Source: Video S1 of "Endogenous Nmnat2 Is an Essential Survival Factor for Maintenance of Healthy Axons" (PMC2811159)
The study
The authors use cultured sympathetic neurons from the superior cervical ganglia (SCG) of newborn mice to ask whether any of the NAD+-synthesising enzymes Nmnat1, Nmnat2 and Nmnat3 has a role in axon maintenance and in degeneration after injury.

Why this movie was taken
It examines tagged Nmnat2 in living, uncut neurites. Nuclei of SCG neurons in dissociated culture were microinjected with a vector expressing Nmnat2 fused to eGFP (50 ng/µl), and imaging began 6 h later. The grey signal is Nmnat2-eGFP fluorescence. Single panel, wide-field epifluorescence, 100x objective, 37°C. Several neurites of injected neurons cross the field; their cell bodies lie outside it, to the left, so the printed 'anterograde' arrow (left to right) points away from the cell bodies. Frames are 0.5 s apart (2 Hz) for about 1 min, with a counter in seconds at top right; playback is 5x real time. Scale bar 10 µm. The genotype is not stated for this movie.

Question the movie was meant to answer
How is Nmnat2-eGFP distributed along the neurites, and does its position change over time, and if so in what direction and how fast?

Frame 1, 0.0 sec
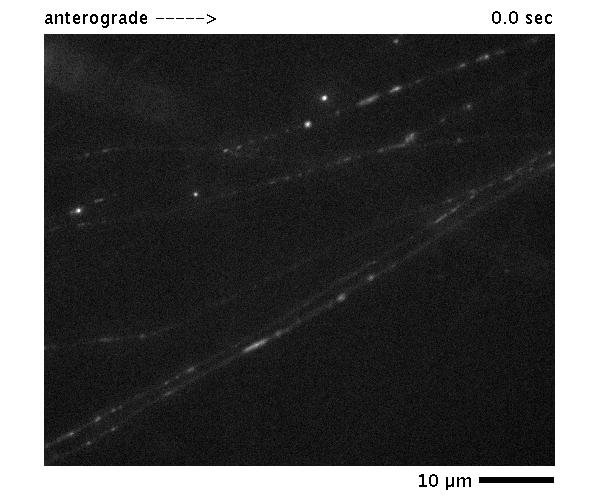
These are long, thin neurites of sympathetic neurons, uncut and alive, far from cell bodies that must supply most of their protein. Nmnat2 makes NAD+ from NMN and ATP. Other work places it on Golgi-related membranes, which it joins through palmitoylation, so newly made enzyme could be loaded onto vesicles and hauled outward by kinesins along microtubules, whose plus ends point away from the soma in axons; dynein would carry cargo back. Soluble protein would instead fill the axoplasm fairly evenly and spread by diffusion and slow transport. The movie tests which applies to the tagged enzyme.

Six hours after vector injection into the nuclei, Nmnat2-eGFP has already reached these neurites and is unevenly distributed: small puncta and short streaks lie strung along each process, over a faint continuous signal that may be soluble or unresolved protein. This pattern favours attachment to membrane carriers. The elongated streaks, several micrometres long in places, could be tubular carriers, clustered vesicles or cargo smeared by movement during exposure. A few round, bright spots sit apart from any clear neurite and may not be transport cargo. The neurites look continuous, without fragmentation. One frame cannot show whether any punctum moves, or which way.

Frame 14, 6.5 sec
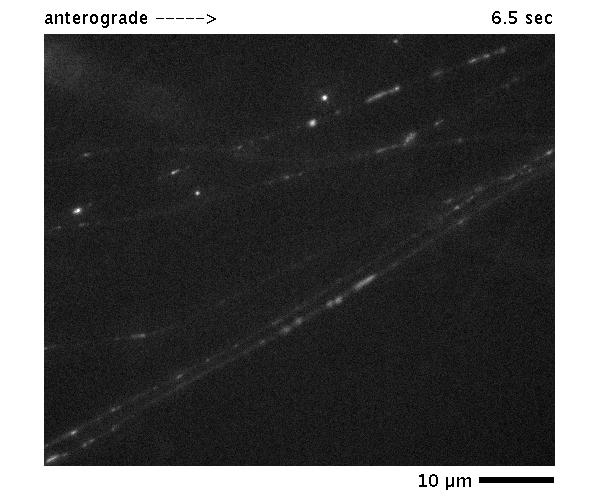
Neurons are hauling Nmnat2-eGFP along their neurites by motor-driven transport, mostly outward but not only. The brightest elongated carrier in the lower bundle travels about 17 µm away from the soma, averaging roughly 2.6 µm/s. It passes near slower puncta without stopping, and a smaller punctum follows at similar speed. Diffusion or slow transport could not carry a compact packet this far, so the enzyme is probably on kinesin-driven vesicles, though the motor is not labelled. Another carrier in the upper neurites moves outward at about 1.6 µm/s.

Some cargo goes the other way: dim puncta return toward the soma, two at 0.8–1.0 µm/s, one in the uppermost neurite at about 1.6 µm/s, and one far out in the lower bundle at about 2.4 µm/s. These are directed runs fast enough for dynein. The swelling on a middle neurite and several bright round spots barely move.

The long streak cannot be motion smear alone: at this speed a 0.5 s exposure adds at most about 1.3 µm, yet it spans about 3 µm, suggesting a tubule or vesicle cluster.

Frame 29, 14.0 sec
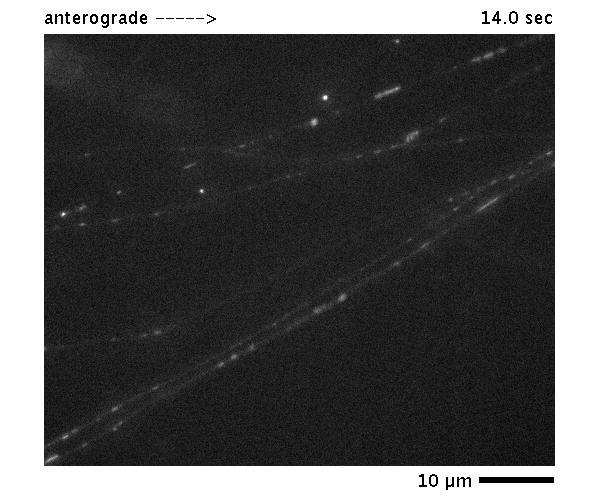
The neurons keep the leading Nmnat2-eGFP carrier moving outward almost without interruption: it covers another 18 to 19 µm, still averaging about 2.5 µm/s. Such a long, steady run fits several kinesins sharing one load.

Traffic runs both ways within the lower bundle. A smaller punctum travels about 10 µm toward the soma, near 1.4 µm/s, and crosses the big carrier at around 10 to 11 s. A second outward punctum appears to pass it later. Opposing carriers probably use separate microtubules, though neighbouring axons overlapping here could look the same.

Meanwhile a bright punctum behind the leader stays nearly parked, and a carrier in the middle-left neurite creeps outward at only 0.3 to 0.4 µm/s. The roughly 3 µm rod in the upper neurite glides outward at just 0.2 µm/s, so its length cannot be motion blur; by 14 s its leading end reaches a stationary punctum, and the two together look longer than either.

Two bright round spots are cargo rather than debris. One at the soma end shifts some 2 µm soma-ward after about 9 s, leaving dimmer signal behind, and one farther out moves about 1.5 µm outward and then back.

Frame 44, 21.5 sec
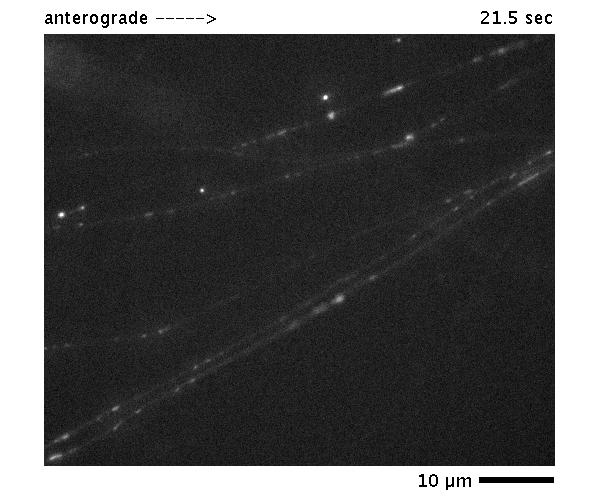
The motors halt the main Nmnat2-eGFP carrier. It runs another 6 µm outward at about 2.4 µm/s until roughly 16.5 s, then stays within about 1 µm for the remaining 5 s. Multiple motors, if present, evidently do not prevent stalling; kinesin detachment, opposing dynein or a local obstacle could each be responsible.

The axon's transport system is not failing generally. A small punctum behind it runs outward at about 3 µm/s and reaches the stalled carrier near 19 s, where the signals overlap, so merging, passing and reversal cannot be told apart. Another punctum travels about 7 µm toward the soma at 1.8 µm/s and meets the parked bright cargo.

In the uppermost neurite, a short streak covers about 13 µm outward, fast then slower. The rounded spot, having stepped out and back, now creeps outward again at about 0.4 µm/s. The rod keeps gliding outward at about 0.2 µm/s and slides onto the stationary punctum ahead of it, so their signals add up to a shorter, brighter streak by 21.5 s. Individual carriers thus pause, creep and run independently.

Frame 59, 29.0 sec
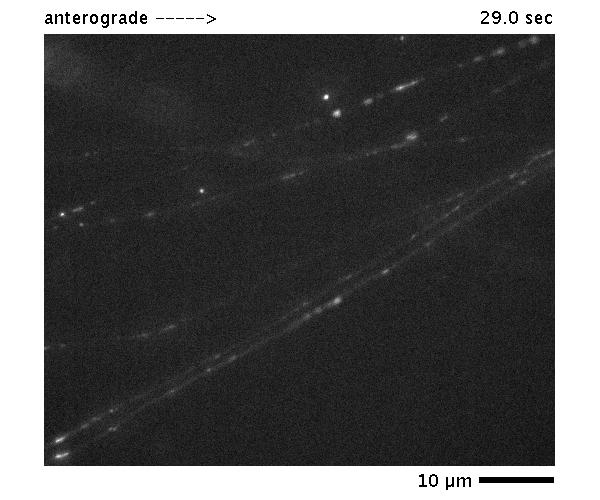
The stalled Nmnat2-eGFP carrier in the lower bundle restarts, so its halt was a reversible pause rather than lasting arrest. It holds until about 25 s, advances just over 1 µm by 26.5 s, then leaves the field outward before 29 s. Re-engaged kinesin or a cleared obstacle could explain this. A small punctum runs about 24 µm outward there at roughly 3.2 µm/s, the fastest sustained run so far, apparently crossing dimmer soma-bound cargo. Another emerges outward from the parked bright cargo; fission and passage from behind look alike here.

In the uppermost neurite, a streak advances about 12 µm at 1.7 µm/s. The rounded spot first steps back some 2 µm to meet it, overlapping near 24.5 s, then both move outward and separate; the dimmer one probably overtakes, and the rounded spot halts again by 27.5 s. That reversal suggests competing motors, though exchange of material is possible.

The rod glides past the stationary punctum: the punctum keeps its place while the rod's leading end advances about 2 µm beyond it. A slow carrier passing a parked one explains this better than a single membrane tubule being stretched.

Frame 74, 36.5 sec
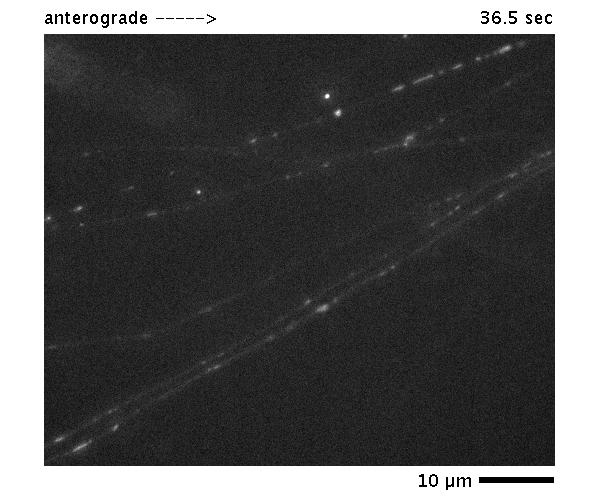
The neurons now pull some of their largest Nmnat2-eGFP cargo back toward the soma. The bright cargo long parked in the lower bundle holds until about 35 s, then moves roughly 1.5 to 2 µm soma-ward by 36.5 s, so it was paused rather than permanently anchored. Dynein engagement is the likely cause. A smaller punctum there returns about 13 µm at 1.7 µm/s, and in the uppermost neurite a distal bright spot drifts back 3 to 4 µm, at 0.5 µm/s.

Outward delivery continues: a lower-bundle punctum runs at about 2.7 µm/s, and the middle-left carrier advances 5 µm at 1 µm/s before pausing near 34 s. A bright streak at the bundle's soma end creeps outward about 3 µm, while its neighbour stays put.

In the uppermost neurite, the outward streak keeps running at about 1.7 µm/s. It crosses the stationary punctum near 31.5 s, catches the slow rod near 33 s and leaves it behind by 36 s, while the rod itself draws clear of the punctum. Three carriers at three speeds overlap and part here, so fusion and fission need not be invoked. The rounded spot stays where it stopped before 29 s: paused cargo, unlike the fixed round spot lying off the neurite.

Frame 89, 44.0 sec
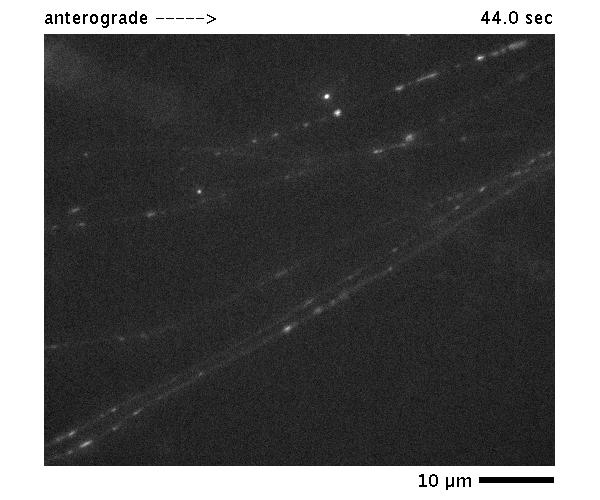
The neurons carry the large, once-parked Nmnat2-eGFP cargo in the lower bundle farther back toward the soma: it travels about 5 µm at roughly 1 µm/s until about 41.5 s, then slows and is almost stationary by 43 to 44 s. The steady directed run strengthens the case for dynein, and the stop shows that soma-bound cargo also pauses. A dimmer punctum sits near its old location; it could be material shed in fission or an outward carrier that crossed it. Return traffic might serve recycling or degradation, which this movie cannot test.

At the distal end of the uppermost neurite, the outward streak meets the soma-drifting bright spot near 41.5 s and their signals merge. A bright carrier then leaves soma-ward at about 1.5 µm/s while a dimmer one continues outward. Crossing is the simplest reading; reversal or exchange of material would look similar.

Outward delivery continues elsewhere. The middle-left carrier resumes its run, covering about 11 µm at an uneven 1.5 µm/s, so its earlier halt was a pause. In the middle upper neurite, a punctum advances about 7 µm at nearly 1 µm/s and meets a dimmer one coming soma-ward from the swelling at about 0.6 µm/s. The rod barely shifts.

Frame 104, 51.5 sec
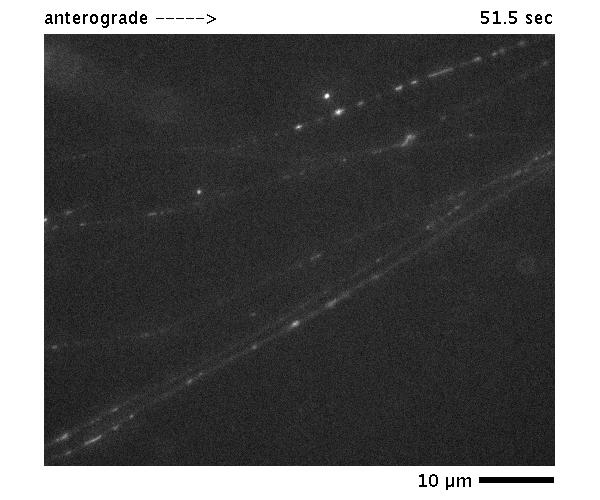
The neurons keep shifting individual Nmnat2-eGFP carriers between running, pausing and reversing. The large cargo in the lower bundle, which had been pulled toward the soma, now creeps outward about 1 µm in 7.5 s. Such slow reversal fits opposing motors in near balance.

In the middle upper neurite, the two carriers that met at 44 s separate: one goes on outward about 4 µm and reaches the swelling by 48 s, the dimmer one continues about 5 µm soma-ward at 0.8 µm/s. They crossed, or bounced, without lasting union. No matching carrier clearly exits the swelling yet, so it may hold cargo, perhaps where microtubules are disordered.

Fast delivery continues: in the uppermost neurite a punctum separates from slower cargo and runs outward at 2.5 to 3 µm/s past the paused round spot. Another runs along the middle-left neurite, leaves its line near 45.5 s and covers about 13.5 µm at 2.5 µm/s across apparently empty space, so it probably follows a branch or crossing process too faint to see.

The bright soma-bound carrier runs about 9 µm at 1.2 µm/s and crosses the rod near 48 s, emerging on its soma side by 51 s. Their overlap accounts for the brief brightening; the rod itself glides 1 to 2 µm outward.

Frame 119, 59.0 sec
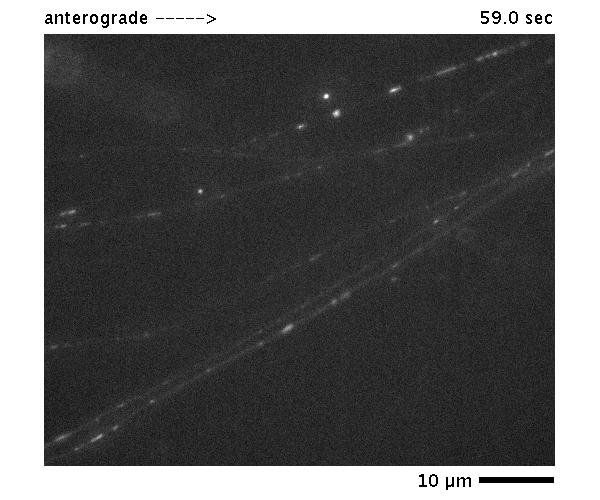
The neurons end the minute still moving Nmnat2-eGFP in both directions, in steps set by individual carriers. The large lower-bundle cargo hardly moves until about 57.5 s, then runs some 1.5 µm soma-ward at about 1 µm/s; this fits renewed dynein pull against kinesin or a tether better than diffusion. Farther out, a small punctum advances about 6 µm at 1.2 µm/s, then overlaps another.

The fast punctum between the visible neurites holds about 2.5 µm/s, reaches the lower bundle near 56–57 s and reappears beyond it by 58 s. It crosses without joining the bundle, which supports a separate, very faint process.

In the uppermost neurite, the soma-bound carrier pauses just outside the stationary punctum, then from 56 s moves onto it; their signals merge and brighten by 58 to 59 s. A dim outward carrier arrives from behind, so overlap is enough to explain the brightening. The rod glides about 1 µm outward.

The middle swelling's signal compacts to round, then from 58 s sends dim signal outward that detaches as two spots by 59 s, so cargo can leave it. Behind it, the soma-bound punctum drifts another 3 to 4 µm at about 0.5 µm/s.

Overall, fast outward runs support vesicular delivery, but motors, membrane identity and any role in survival remain untested here.

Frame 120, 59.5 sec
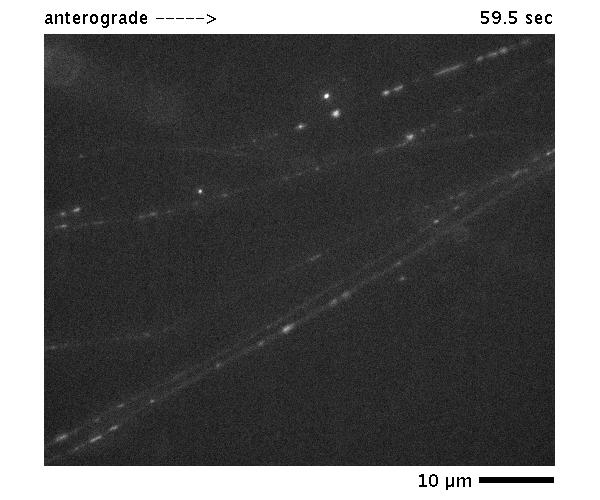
The neurons separate the two Nmnat2-eGFP signals that had just merged behind the rod in the uppermost neurite. Within 0.5 s they resolve into two spots about 1.7 µm apart: the outer one keeps the stationary punctum's place, and the inner one lies roughly 1 µm nearer the soma than the merged signal, where the soma-bound carrier would be if it had crossed. This argues against lasting fusion; passing on separate microtubules is the simplest reading, though brief contact with exchange of material remains possible.

Outward transport continues: a small lower-bundle punctum behind the large cargo appears to advance about 1.4 µm, near 3 µm/s, while another farther out gains just under 1 µm. The large cargo keeps moving soma-ward, another 0.5 µm at about 1 µm/s, so its late restart is a run rather than a single jump. The rod stays put over this half second, and neighbouring carriers are still controlled individually. A dim spot beyond the middle swelling is slightly farther outward, in keeping with departing cargo.

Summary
SCG neurons carry much of the visible Nmnat2-eGFP along their neurites as discrete packets, probably membrane carriers moved by kinesins outward and dynein inward; a dim continuous signal remains. At 0 s, puncta and streaks line uncut neurites. The brightest lower-bundle carrier travels about 36 µm outward by 14 s, pauses from about 16.5 to 25 s, then restarts and leaves before 29 s. Smaller puncta run outward at up to about 3 µm/s, while others return at 0.5–2.4 µm/s. A large cargo parked until about 35 s is pulled roughly 7 µm soma-ward by the end, with stops and a small reversal. The middle-left carrier accelerates outward, then parks from about 50 s.

In the uppermost neurite, a rod-shaped carrier about 3 µm long glides outward all minute, some 11 µm at about 0.2 µm/s. It passes a punctum that never moves, is overtaken by an outward streak at about 33 s and is crossed by a soma-bound carrier at about 48 s. These overlaps separate again, so none requires fusion.

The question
The movie answers this clearly for the bright packets, partly for the whole protein pool. Nmnat2-eGFP is concentrated in puncta and elongated carriers (0.0 s), and many change position. Long runs are mostly outward, typically 1–3 µm/s; the clearest is the leading carrier between 0.0 and 14.0 s, at about 2.5 µm/s. Some cargo moves soma-ward, shown by the large lower-bundle cargo between 35 and 42 s and the bright carrier in the uppermost neurite between 42 and 59.5 s, and many carriers pause. These speeds fit fast axonal transport. Moving tracks cross sample points along four neurites roughly four times as often outward as soma-ward; this counts crossings, not individual carriers. The dim signal's mobility, motor identity, the behaviour of endogenous Nmnat2 and any role in survival are not shown.

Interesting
1. Two elongated carriers are both about 3 µm long, yet one runs at 2.5 µm/s and the other at 0.2 µm/s, and the fast one keeps its length when it stops. They could be Golgi-derived tubules or vesicle rows. I am confident they are not just motion blur, unsure which they are. Super-resolution or correlative electron microscopy with Golgi and vesicle markers would tell.

2. Some sites hold signal throughout while traffic passes: the middle swelling, which carriers enter and leave on both sides, and one stationary punctum in the uppermost neurite. They could be local holding sites, perhaps at microtubule gaps or synapse-like varicosities. Persistence is clear at both; whether the material there is exchanged is not. Photobleaching the sites while imaging microtubule ends, mitochondria and synaptic markers would test turnover and cause.

3. The large lower-bundle cargo pauses, returns and creeps outward, suggesting opposing motors on one carrier. It might be a degradative organelle carrying enzyme for disposal, but in SCG neurites moving Nmnat2 carriers rarely carry the lysosomal marker LAMP1 and often carry trans-Golgi and synaptic vesicle markers (PMC3627647), so a Golgi-derived carrier is more likely. Switching is clear; its identity is a guess. Two-colour imaging with LAMP1, Rab7 and TGN38, plus acute kinesin or dynein inhibition, would separate these possibilities.

